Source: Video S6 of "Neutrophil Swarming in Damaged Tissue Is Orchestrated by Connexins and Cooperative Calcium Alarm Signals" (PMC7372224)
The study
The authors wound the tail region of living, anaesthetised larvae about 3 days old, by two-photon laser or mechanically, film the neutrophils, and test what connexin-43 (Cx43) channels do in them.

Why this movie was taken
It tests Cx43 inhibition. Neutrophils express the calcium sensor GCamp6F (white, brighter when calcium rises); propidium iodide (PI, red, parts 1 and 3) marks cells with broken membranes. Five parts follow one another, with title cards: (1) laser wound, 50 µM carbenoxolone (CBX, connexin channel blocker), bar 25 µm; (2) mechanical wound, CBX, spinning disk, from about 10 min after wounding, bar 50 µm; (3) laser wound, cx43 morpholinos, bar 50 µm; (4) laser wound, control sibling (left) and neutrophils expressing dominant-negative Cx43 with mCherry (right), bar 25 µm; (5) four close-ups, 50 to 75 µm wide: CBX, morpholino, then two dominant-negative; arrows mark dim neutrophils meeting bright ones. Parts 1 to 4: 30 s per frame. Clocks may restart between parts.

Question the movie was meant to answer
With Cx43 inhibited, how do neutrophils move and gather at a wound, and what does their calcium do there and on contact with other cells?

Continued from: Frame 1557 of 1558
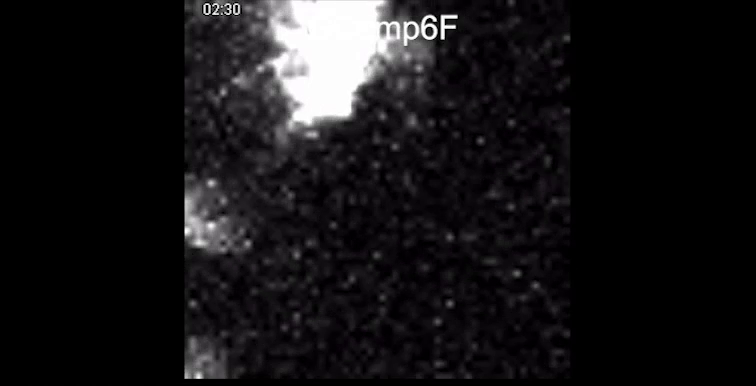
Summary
Wounding triggers two calcium events in neutrophils, and Cx43 seems to matter mainly for the second. The early flare in distant CHT neutrophils survives every inhibition tested at a laser wound: it is seen at 01:00 under CBX, at 00:30 in the morphant, and at 00:30 in about a dozen cells each of the control sibling and the dominant-negative larva. It fades within about one to three minutes. ATP from ruptured cells is a likely trigger.

Neutrophils then crawl to the damage. In the control sibling, two pioneers were calcium-high at 10:00, about six bright, rounded cells were packed together by 25:00, and the group was still lit at 59:30. Inhibited neutrophils arrived but held together less. CBX cells came and went from 20:00 to 149:00 without a flare; at a mechanical wound they formed groups that loosened within minutes up to 01:58 (probably hours:minutes), although one leader stayed bright for over half an hour. Knockdown is a partial exception: three to five cells were bright together from 12:30 to about 31:00, then only scattered cells flashed. Dominant-negative cells lit briefly and singly. In the close-ups, dim neutrophils reached calcium-high ones within minutes and showed at most a weak, passing rise. Pioneers probably release ATP through Cx43, letting calcium into neighbours and promoting LTB4 relay, but neither ATP nor LTB4 was measured.

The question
With Cx43 inhibited, neutrophils still crawl, reach wounds and can raise calcium individually, but they rarely form a lasting, jointly bright cluster. Dim cells approaching or apparently touching bright ones mostly stay dim.

The movie answers partly. The clearest evidence is the control versus dominant-negative pair (frames 817–961), which places the need for Cx43 in neutrophils themselves. Frames 81–373 and 409–541 show poor gathering under CBX, and 592–763 a small, temporary joint alarm in the morphant; frames 1033–1557 show the failed handovers. The control close-ups needed for comparison are in the paper's Video S2: there, arrowed dim neutrophils become as bright as the cell they touch within about one to two and a half minutes, and control mechanical-wound groups stay bright for over an hour. These are not matched siblings. Only one control larva appears here, and depth overlap can mimic contact. Hemichannels and gap junctions are not separated.

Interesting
1. Calcium-high neutrophils behave differently. The knockdown cell stayed round while its lit area fell by about half (frames 1185–1312), while CBX and dominant-negative bright bodies kept changing shape (1145, 1445). These may be dying and living alarm states. Moderately sure of the shapes, unsure of the fates; film PI or annexin V with GCamp6F, and follow each cell.

2. Inhibited neutrophils still spike singly. A knockdown CHT neutrophil was bright about 80 µm from the wound after the first wave had faded (frame 597), morphant wound cells flashed one after another (736–760), and under CBX a body beside a calcium-high cell flashed three times (1087, 1099, 1129). The trigger may be spared while its spread is lost. Confident of the flashes, unsure of the cause; compare flash rates with unwounded larvae, with and without apyrase to remove ATP.

3. Under CBX, a leading fin neutrophil held high calcium from 00:07 to at least 00:43, yet tRFP_5-LO stayed in compact, probably nuclear, bodies without a visible rim (frames 430–466). Calcium in one cell may not be enough to move 5-LO. Low confidence, because the control rim in Video S2 shows only in a magnified inset; image CBX larvae at that magnification, score rims against calcium duration, and measure LTB4.

